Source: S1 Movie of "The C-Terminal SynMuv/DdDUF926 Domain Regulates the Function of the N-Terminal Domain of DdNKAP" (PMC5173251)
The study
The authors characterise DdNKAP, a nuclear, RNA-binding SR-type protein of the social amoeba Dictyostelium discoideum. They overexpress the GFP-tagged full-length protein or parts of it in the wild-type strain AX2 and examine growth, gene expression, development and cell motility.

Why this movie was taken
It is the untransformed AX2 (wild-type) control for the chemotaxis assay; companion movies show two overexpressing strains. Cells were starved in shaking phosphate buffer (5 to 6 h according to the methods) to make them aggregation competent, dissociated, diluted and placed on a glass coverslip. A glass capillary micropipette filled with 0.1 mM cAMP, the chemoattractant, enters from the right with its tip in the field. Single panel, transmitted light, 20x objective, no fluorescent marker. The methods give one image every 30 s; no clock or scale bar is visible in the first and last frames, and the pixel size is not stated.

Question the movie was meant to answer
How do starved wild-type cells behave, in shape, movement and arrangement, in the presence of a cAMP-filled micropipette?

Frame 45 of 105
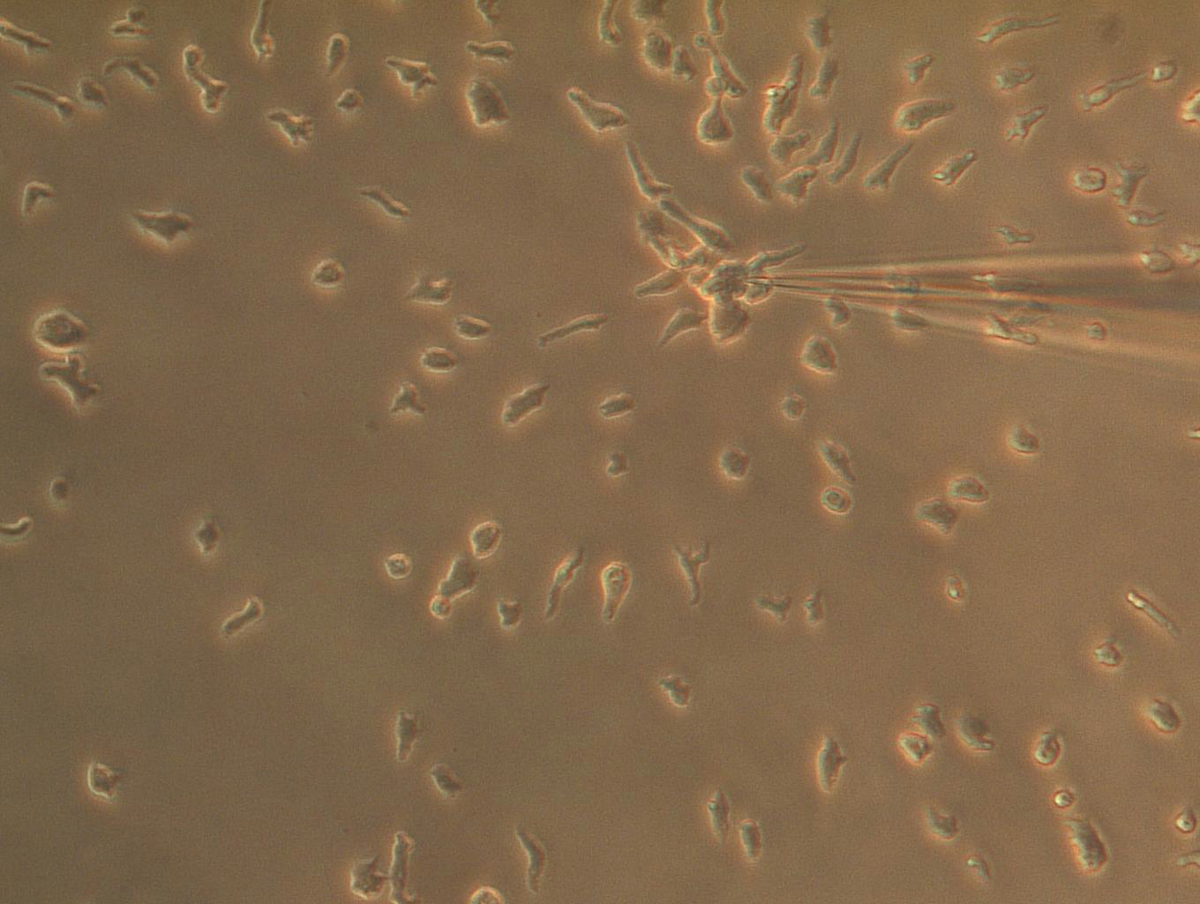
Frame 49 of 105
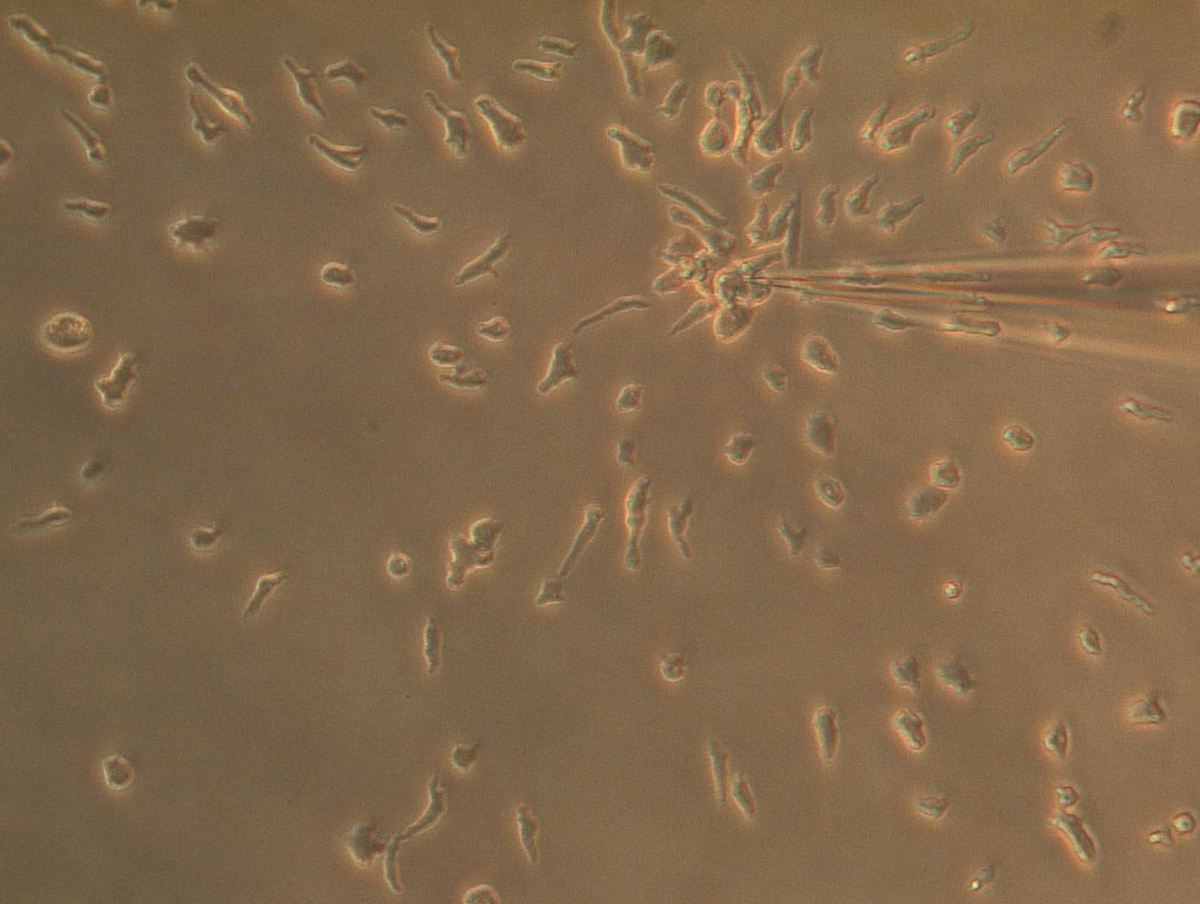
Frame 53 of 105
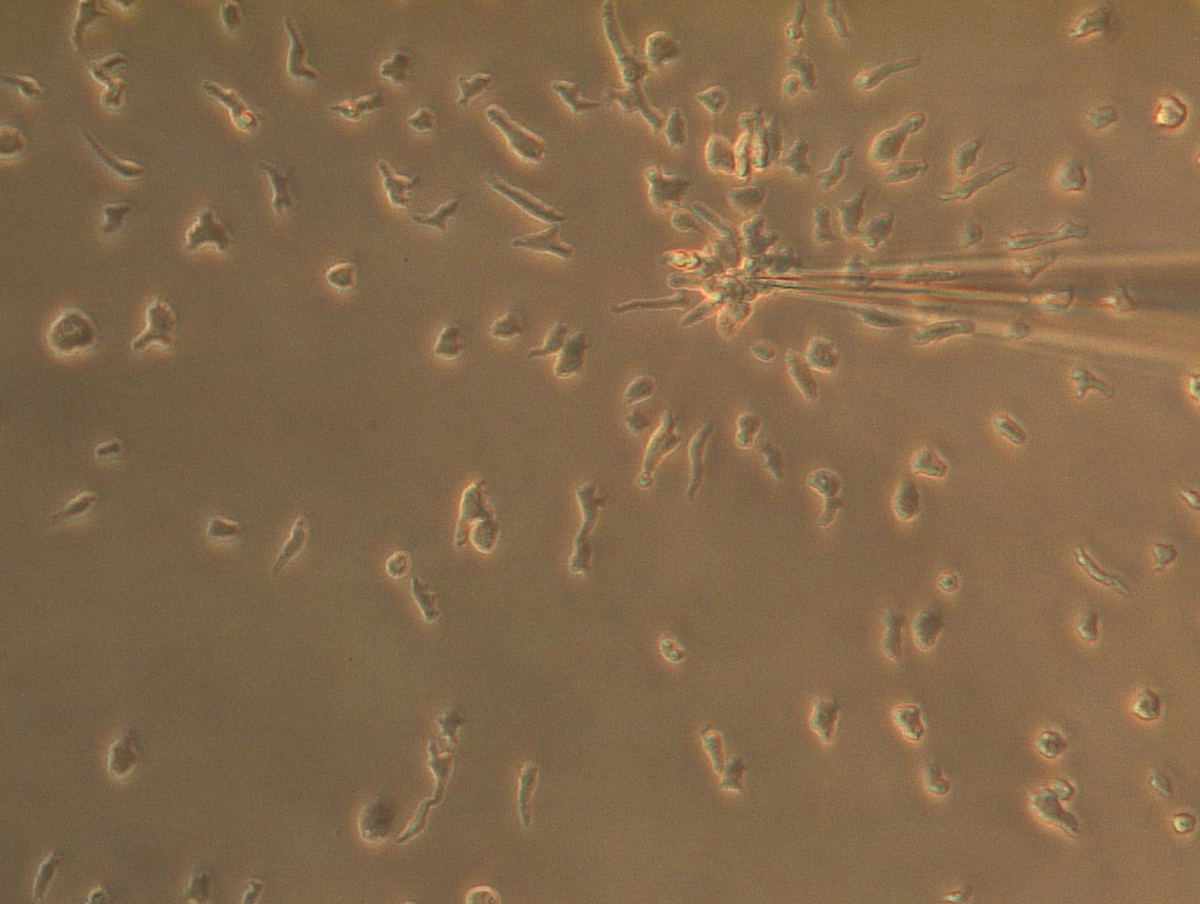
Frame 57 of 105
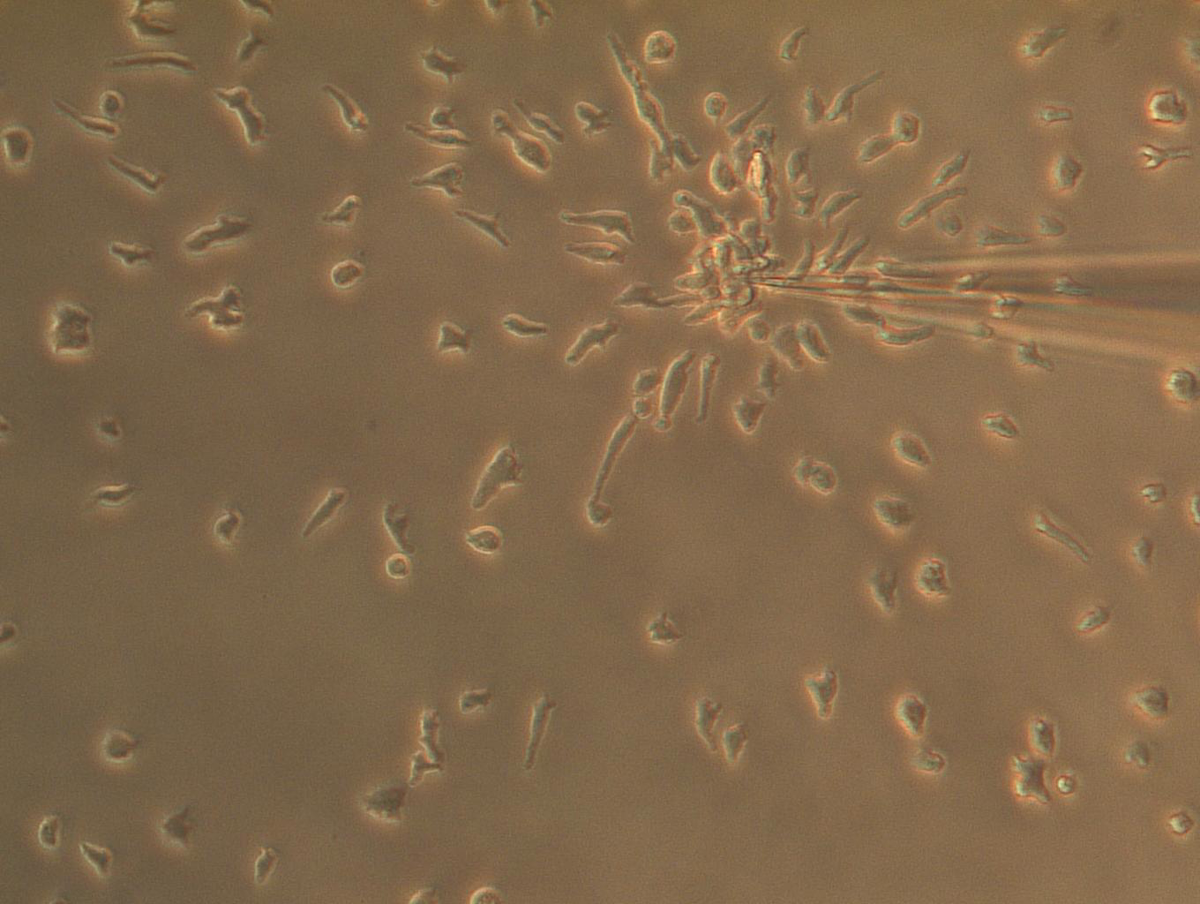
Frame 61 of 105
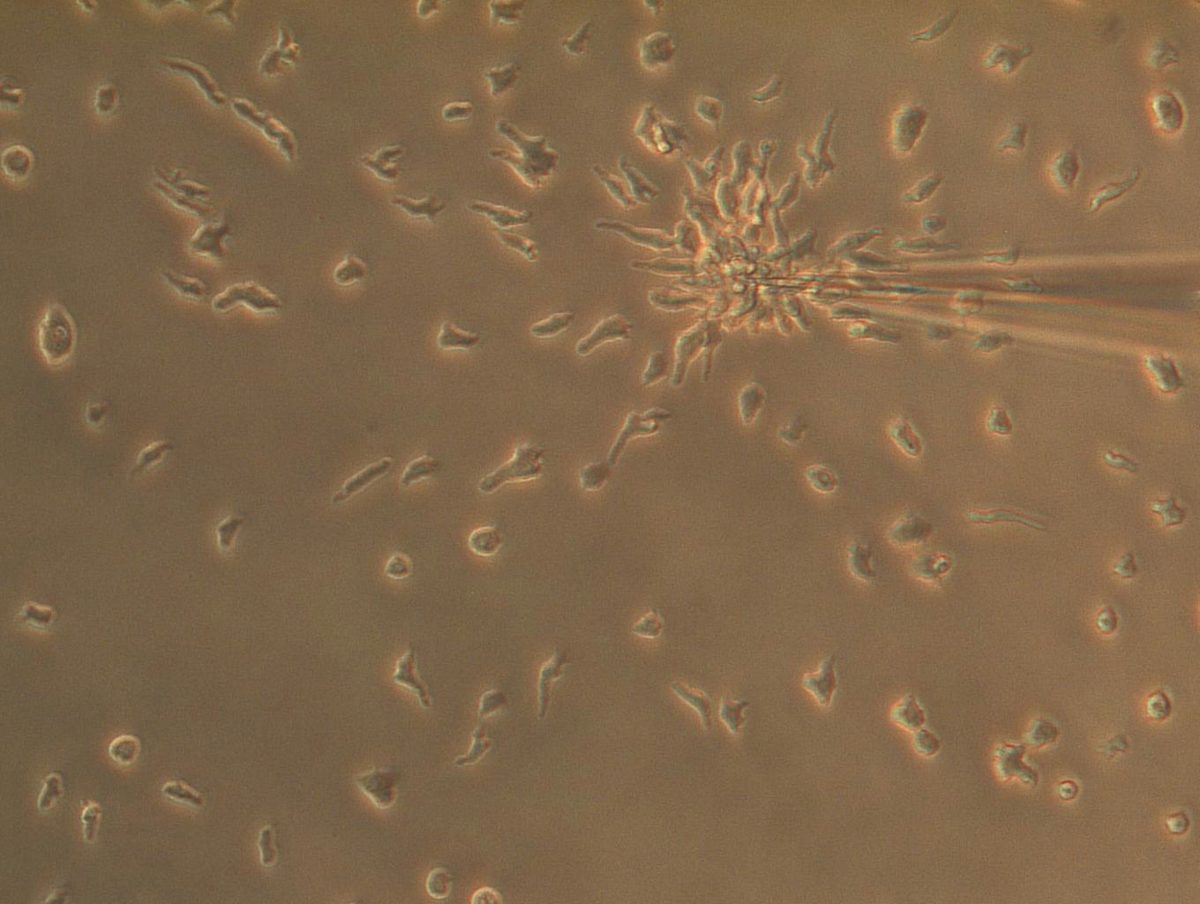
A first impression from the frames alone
Population-wide alternation of slender fast movement and blunt slow phases, with distant cells lagging near ones. Seen: separate cells on opposite sides become slender together (about frames 49, 73, 90, 98-99) and blunt or angular together (about frames 69, 93-96, 105). The notes place slow phases near 28, 33, 38, 41, 46 and 51 min, with distant cells delayed by roughly 40 s. Established: starved cells relay cAMP in waves and lose direction as cAMP falls. Inference: a travelling cAMP wave may sit on top of the imposed gradient. An unsteady pipette could do the same. The assay was meant to present a steady source, so this dynamic would affect any speed or persistence value averaged from it. Few cycles are available and the intervals are uneven.

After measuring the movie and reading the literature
Amoebae near a cAMP pipette surge in waves
In a test meant to show steady crawling toward a chemical source, starved amoebae instead surge and stall together about every four to five minutes, and five of the six surges measured spread outward from the mound at the pipette, probably because the cells relay their own signal.

What causes the rhythm cannot be tested here: there is no cAMP sensor, no tracer and no relay-deficient strain. The rhythm itself is clear. Starved Dictyostelium cells in this control movie do not crawl to the pipette at a steady pace; from about frame 45 they surge and stall together. Inward velocity in three sectors rises and falls in step (mean r 0.45, p 0.0002). The last four intervals between slow phases are 8-10 frames, 4-5 min, and all six slow phases noted by the first reader match within 1-2 frames. The same cells stop and restart: 91% of 34 sped up between frames 91-94 and 96-98.

The surges travel outward in five of six pulses; the first, frames 42-57, shows no lag. Overall the delay is 0.3 frame per 100 px, and none of 199 distance shuffles fits as well, though the gain in fit is small. A blind search over frames 56-104 puts the origin at the mound. Brightness, focus and pipette position do not explain the rhythm, and uneven frame timing could not create a delay. The shape claim is weaker: elongation follows the surge, but coherence is modest (r 0.18), and frames 69 and 90 are poor examples.

The likeliest explanation is natural cAMP relay, with the crowd at the tip acting as an aggregation centre. The period matches the roughly 5 min wild-type rhythm (PMC3795335). Shared velocity rhythm is not detectable in frames 1-44, yet late frames thinned to the same cell numbers show it in every draw. Some early coherence of aspect ratio speaks against a sharp onset. Fluctuating outflow remains possible: surge strength falls with distance, and a diffusion-like delay fits as well as a constant-speed one.

The GFP-DdNKAP movie also shows outward pulses (0 of 199 shuffles as good), slower and with a less certain origin, and it fails the lag-free sector test. The third movie is too dense to count.

The paper says that cells orient, move to the pipette and stream; Fig 8A gives stills and averages, and the supporting methods do not mention the assay. Such waves are textbook biology, measured better with cAMP sensors (PMC10027319). What is added is that this control recording contains them, and that measured speed (about 5-8 px/frame in fast phases, 2.6-4.2 in slow) depends on wave phase: a caution for this assay, not a discovery.

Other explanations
1. Unsteady pipette outflow (about 17%). For: origin at the tip; inward surge falls from 7.3 px/frame near to 3.6 far; diffusion-like delay not excluded. Against: no detectable rhythm in frames 1-44 at matched cell number; the wall does not move with the rhythm; the period is the known biological one; a second recording (S2) also shows outward pulses. Not excluded without a tracer. 2. Irregular frame intervals, focus or light changes (<2%). Against: none gives a distance-dependent delay or changes heading; brightness and sharpness do not follow the rhythm. 3. Chance or changing cell sample (<1%). Against: shift and distance-shuffle nulls, paired tracks. 4. Cell-intrinsic pseudopod cycles (<1%): would not synchronise the field.

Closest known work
Nearest opened: PMC3795335 (passages read): wild-type about 5 min waves from about 270 min of starvation, alternating bands of migrating and quiescent cells. Same rhythm and alternation; differs in having no imposed source in that assay and a dense layer on agar. PMC10027319 (passages read): single-cell cAMP, speed and chemotaxis index across successive waves; same kinematics with a sensor, no pipette. PMC3547869 (passages read): elongated moving and rounder resting cells in 5-6 min cycles, circularity change found faint, as here. PMC4272253 (passages read): directional movement suppressed when attractant falls; artificial waves. PMC3642071 (passages read): relay in an imposed linear gradient giving streams and clumps; its model leaves waves out. PMC4938087 (passages read): waves every 5-10 min. PMC6408547 (passages read): modelled dense clusters become wave centres; no external source. McCann 2010 (PMC2864714), the likeliest precedent for relay under an imposed source, could not be opened. Classic pulsed-micropipette work is recalled only, unchecked. Left as new: the measured rhythm inside a routine constant-pipette assay.

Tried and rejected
A fixed dark-body threshold missed many cells; replaced by texture segmentation. Whole-frame difference is dominated by noise and brightness steps, and phase correlation of the pipette region is confounded by passing cells; wall profiles used instead. Solidity shows no significant rhythm. Linear against quadratic delay does not separate relay from diffusion. First version of the per-pulse test returned no output; rerun faster. S3 unusable for single-cell lag.

